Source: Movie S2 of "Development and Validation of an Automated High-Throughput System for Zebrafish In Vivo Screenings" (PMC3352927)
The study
The authors build a robotic platform that dispenses living zebrafish embryos into 96-well plates, adds compounds, images each embryo and analyses the images by software. One of its two assays tests compounds for effects on the heart.

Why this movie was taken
It is one of a set of example heart recordings from untreated and drug-treated embryos. This embryo was treated with 50 µM lidocaine, an antiarrhythmic drug that blocks sodium channels. In this assay, transgenic embryos express the green fluorescent protein copGFP under the heart-muscle promoter Cmlc2, so green marks the heart. Embryos are dispensed at 48 hours post-fertilization, incubated with compound for 3 h at 28.5°C, and filmed without anaesthetic at about 27.5°C. Single panel, cropped around the heart, 10× objective. The methods state 512 frames at 30 frames per second (about 17 s); many frames in this file are repeats, so its true frame interval is uncertain. No clock or scale bar.

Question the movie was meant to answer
How does the heart beat in an embryo treated with this compound, in rate, in rhythm and in the coordination of its chambers?

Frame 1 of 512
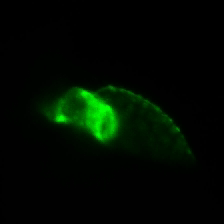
The heart of this roughly two-day-old zebrafish is a looped, two-chambered pump: one atrium receives venous blood returning over the yolk, and one ventricle ejects it through the outflow tract. At this age in normal embryos, pacemaker cells at the venous inflow trigger each beat. Excitation crosses the atrium, slows at the atrioventricular canal, then sweeps the ventricle (PMC5747520), so the chambers contract in turn. Lidocaine blocks voltage-gated sodium channels, which could weaken excitation or slow its spread. The recording asks whether the beat becomes slow, irregular or uncoordinated between chambers.

In this frame, the cardiomyocytes, marked by Cmlc2-driven copGFP, enclose a small, bright chamber with an intense spot at its far end and a much broader, dim chamber whose thin outer wall is beaded. Between them lies a bright ring around a narrow lumen. The small chamber is probably the ventricle, the broad one the atrium, and the ring the atrioventricular canal region seen partly end-on. Atrial muscle is thinner, and cmlc2 is expressed more weakly there than in the ventricle at this age (PMC2773122), which fits. The terminal spot probably marks the outflow end. A small, bright ventricle beside a broad atrium suggests late ventricular contraction, but one still image cannot establish beat phase, rate or any drug effect.

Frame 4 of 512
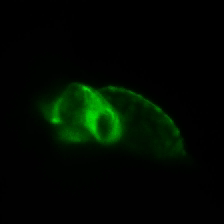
The ventricle is relaxing and beginning to fill, and the atrium is just starting its next contraction. The ventricle's projected area grows by roughly a quarter: its outer wall moves outward, a faint, probably defocused lobe emerges below it, an inner fold appears and then flattens, and its copGFP-labelled wall dims as muscle spreads around a larger cavity.

The atrioventricular canal ring opens from a slit to a broad oval, so the passage between the chambers widens before the atrium pushes blood through it. Most of this opening falls between the first two frames, but the heart advances there by about three frames' worth of its cycle, so about two frames are probably missing and the apparent suddenness is not physiological.

The atrium is slightly larger at frame 2, then shrinks; by frame 4 its wall has drawn in at the end away from the canal while the canal has barely moved. That order fits excitation starting at the venous inflow. Less than one beat is visible, so rate, conduction and any lidocaine effect remain unresolved.

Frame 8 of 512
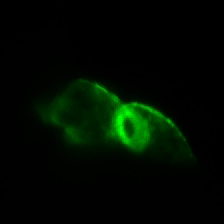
The atrium empties into the ventricle: this is atrial systole. The atrial outer wall draws inward and brightens, as expected when labelled myocardium shortens, while the ventricle, the chamber with the terminal bright spot, widens sharply and its wall dims. Between frames 4 and 6 the canal ring is pulled quickly toward the shrinking atrium, then it nearly stops. The ventricle is largest at frames 6 to 7, having gained about two thirds in projected area since frame 4. Rotation could exaggerate the change.

Frame 8 catches the handover. The atrium is at its smallest, the canal rim has brightened strongly, its lumen has begun to narrow from its widest at frame 7, and the ventricle has just started to shrink. Canal muscle is therefore probably contracting after the atrium and at, or just before, the start of ventricular systole, although the ring also moves through focus.

The chambers trade volume in turn, as pumps in series should, but rhythm and drug effect are still unresolved.

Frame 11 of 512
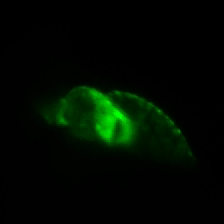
The ventricle is now contracting while the atrium refills, the reverse of the previous interval. The ventricle loses about a third of its projected area at a nearly steady pace: its roof and far end draw in first, then the canal moves toward them. Its muscle brightens beside the canal first, as copGFP-labelled cardiomyocytes crowd together; the terminal spot starts to brighten only at frames 10 to 11. The atrium grows mainly at its canal end, where the outer wall bulges, and that wall dims into separate spots, probably individual cardiomyocytes or small groups being stretched apart.

The atrioventricular canal region reverses course and moves toward the shrinking ventricle. Contracting ventricular muscle probably pulls it, helping to draw venous blood into the atrium. Its lumen narrows to a slit, which could limit backflow, but tilting would look similar and blood flow is not visible.

Atrium-then-ventricle order therefore survives lidocaine in this cycle; one cycle cannot show rate, regularity or subtle conduction delay.

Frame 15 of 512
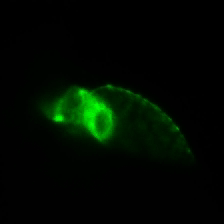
The ventricle reaches end-systole and the atrium is nearly refilled. The ventricular cavity shortens mainly because the atrioventricular canal region travels toward the terminal bright spot. That travel slows as contraction nears completion, ventricular size bottoms out at about frame 14, and the wall and spot brighten as copGFP-labelled muscle crowds together. The outer atrial wall shifts little, so the atrium lengthens mostly at its canal end. This supports piston-like filling, in which ventricular shortening pulls the canal and probably draws in venous blood.

Frame 15 catches the turn into relaxation. The ring's lumen widens from a slit to an oval, mostly at the end, and the ventricular roof has just begun to lift while the chamber is still small. The canal muscle may be relaxing, or the twisting heart may be turning the ring face-on.

The slit-to-oval change resembles the one early in the movie, so about one cycle has passed. Missing frames at the start shorten the apparent interval, and one recurrence cannot establish rate, regularity or a lidocaine effect.

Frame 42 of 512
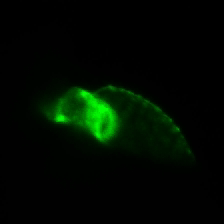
The heart returns to nearly the same late-systolic state after about two more cycles. The ventricle is again small and bright and the atrium broad, with no lasting dilation or lost contraction. Each cycle spans about 14.2 frames, or 127 beats per minute if the interval is the stated 1/30 s; no frame repeats its neighbour. The study's untreated example embryo cycles in about 11.4 frames, so this heart is slower than that one, though one pair of embryos cannot attribute the difference to lidocaine.

The order also persists. The ventricle begins relaxing as the canal ring opens, then the atrium contracts abruptly and pulls the canal toward itself while the ventricle fills. Ventricular shortening follows more gradually. Myocardium brightens beside the canal before it brightens at the opposite end, so excitation probably spreads from the canal toward the outflow, although rotation may contribute.

In the sampled cycle one ventricular beat follows one atrial beat, so lidocaine has not abolished atrioventricular conduction.

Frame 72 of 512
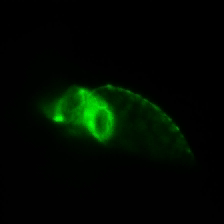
The heart keeps a steady rhythm with ordered spread of contraction. Late ventricular systole at frame 42 recurs 28 to 29 frames later, and frame 72 matches the phase 14 frames before it, so cycle length is constant to about one frame. Frame 72 itself is early ventricular relaxation: the canal ring is open, and a faint lower ventricular lobe is reappearing.

Atrial contraction starts at the end away from the canal, where the wall draws in while the canal has barely moved, then engulfs the chamber within about two frames. This supports that end as the venous inflow, with pacemaker cells probably there. The canal rim brightens as atrial shortening finishes, and about one frame later its lumen narrows and the ventricle begins to shrink, almost together. Ventricular onset follows atrial onset by about four frames, a little over a quarter of a cycle. That fits slow atrioventricular conduction, which zebrafish show from 36 hours (PMC8558220). The untreated example embryo has a similar lag of about four frames, so no lengthening of a frame or more is evident here. No dropped beat or chamber dissociation appears in the sampled cycles.

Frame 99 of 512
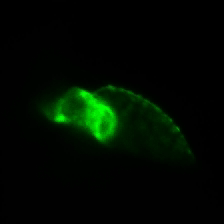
The heart keeps its rhythm and one-to-one sequence, with no visible loss of contraction. Late ventricular systole at frame 99 nearly matches the state 14 frames earlier, and frame 99 falls just short of two full cycles after frame 72, so cycle length still has not drifted.

This cycle shows that ventricular filling depends heavily on the atrium. As the ventricle relaxes, its canal ring opens and the lower lobe reappears, but this accounts for only about a quarter of the chamber's gain in projected area. The atrial wall then draws in first at the inflow end, and within about two frames the canal is pulled toward the atrium and the ventricle expands sharply. Area in one plane is only a proxy for volume.

About four to five frames after atrial onset, myocardium beside the canal brightens while the terminal ventricular spot is still dim; the spot brightens only later. This again supports delayed conduction, then spread away from the canal, though focus may exaggerate it. The delay is close to that in the untreated example, so the longer cycle seen here lies mostly in the time from ventricular contraction to the next atrial beat.

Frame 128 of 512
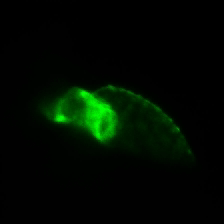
The heart repeats its late-ventricular-systole state after two more cycles, with the ventricle again small and bright, the canal region drawn toward it and the atrium refilled. The atrium still fires before the ventricle, one to one, with no dropped beat. Successive matches fall 14 to 15 frames apart, as expected for a cycle of about 14.5 frames here, sampled in whole frames.

Relaxation seems to follow the same path as contraction. The ventricular wall next to the canal dims first, while the terminal spot toward the presumed outflow stays bright and dims mostly as the atrium contracts. Delayed outflow relaxation could limit backflow before outflow valves mature, though flow and valves are not visible.

The relaxed ventricular wall briefly forms inner folds, which disappear as atrial contraction distends the chamber. This supports weak filling before the atrial push. Lidocaine has not visibly disrupted coordination here.

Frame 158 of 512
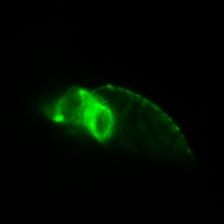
The heart is still beating one to one, with atrium before ventricle. Frame 158 repeats the state 14 frames earlier, and frame 128 recurs at about frame 157, so the cycle has not drifted. The ventricle is turning from late contraction to relaxation: its terminal spot is still bright, but the canal ring has begun to open.

The ring behaves as a phased gate. It stays widely open as the atrial wall draws in, then its ventricular-side rim brightens and its lumen narrows to a slit as the adjacent ventricular muscle contracts. It reopens before the terminal ventricular muscle relaxes. Canal muscle probably squeezes endocardial cushions together, which could reduce backflow before mature valve leaflets form. It is unlikely to stop it: in normal embryos of 48 hours, blood runs backward through the canal for more than 30% of the cycle (PMC2773122). Rotation locked to each beat could also mimic closure, and flow is not visible.

Lidocaine has left this coordination visibly intact.

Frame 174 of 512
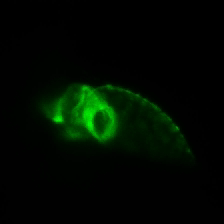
The heart has completed one more full cycle and is again in early ventricular relaxation, just before the next atrial beat. Frame 174 matches the state 14 to 15 frames earlier, so rhythm and one-to-one sequence still hold under lidocaine.

As the atrium contracts, its separate bright spots merge into a smoother, brighter wall, then reappear as it refills. This fits the earlier idea that they are cardiomyocytes or small groups drawn together and stretched apart, although motion blur and focus may help smooth the wall.

The canal ring reopens from a slit to a wide oval while its position hardly changes, and the inner ventricular fold and lower lobe return. Opening therefore does not depend on travel of the whole canal, which favours relaxing canal muscle, though tilting in place could still contribute. Earlier in this cycle the ring looked blurred while the canal was moving fastest, but was wide open again once it slowed, so there is no clear narrowing until the ventricle begins to contract.

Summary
The heart works as two pumps in series, beating steadily and one-to-one through the whole recording, 36 beats in 512 frames (about 17 s if the interval is 1/30 s). CopGFP-labelled atrial muscle contracts first, starting at the presumed inflow end. The atrioventricular canal is pulled toward the atrium and the ventricle expands sharply (frames 4–7). About four frames after atrial onset, ventricular muscle contracts from the canal toward the terminal bright spot, probably the outflow end, while the atrium refills (frames 8–14). The ventricle then begins relaxing and the canal ring opens before the next atrial beat.

The cycle lasts 14.3 frames on average, with a spread of about 0.2 frames and a longest cycle of 15.0 (near frame 450). Late ventricular systole recurs at frames 42 and 128, which also identifies frame 1 as that phase. About two frames are probably missing between frames 1 and 2, so the jump there is not a fast relaxation. The excursion of the beat does not weaken from start to end.

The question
The movie answers this well for this one heart. Rate is about 126 beats per minute at the stated 30 frames per second; no frames are repeated and no looping is evident. Rhythm is regular, and coordination is intact: each atrial beat is followed by one ventricular beat, with no block, pause or dissociation. The same analysis clearly shows alternating beats in the study's terfenadine example (Movie S3), so a comparable disturbance would have been seen.

The study's untreated embryo (Movie S1) cycles in 11.4 frames, about 158 beats per minute, so this heart is about 20% slower. Its atrium-to-ventricle lag is about four frames in both, so the extra time falls mainly between ventricular contraction and the next atrial beat. Lidocaine is known to slow the zebrafish heart by lengthening that interval (PMC2773122), so a mild drug slowing is plausible. With one embryo each and no pre-drug recording it is not proven: another study reports 137 ± 8 beats per minute in untreated embryos of 48 hours (PMC13262856). A change in conduction delay of less than about one frame would be missed. Lidocaine at 50 µM has not visibly disorganised this heart.

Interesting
1. The canal ring narrows around ventricular systole (frame 11) and opens in early relaxation (frame 174). Canal muscle may press the cushions together before leaflets mature, reducing but probably not stopping backflow, which is substantial at this age (PMC2773122). Moderate confidence, because tilting could mimic it. Fast light-sheet imaging with labelled endocardium and blood cells would test closure and backflow.

2. Ventricular muscle at the terminal bright spot brightens last and stays bright after the wall near the canal dims (frame 174). Late outflow contraction may limit backflow from the arteries. Low to moderate confidence, because focus or overlapping wall could contribute. Voltage or calcium mapping would separate delayed excitation from movement.

3. The relaxed ventricle shows an inner fold (frame 174) that vanishes when the atrium contracts, and only about a quarter of its gain in projected area comes before the atrial push, suggesting filling depends mainly on the atrium. Moderate confidence, because volume is inferred from one plane. Optogenetic silencing of the atrium while pacing the ventricle, with volumetric imaging, would measure the contribution, with and without lidocaine.

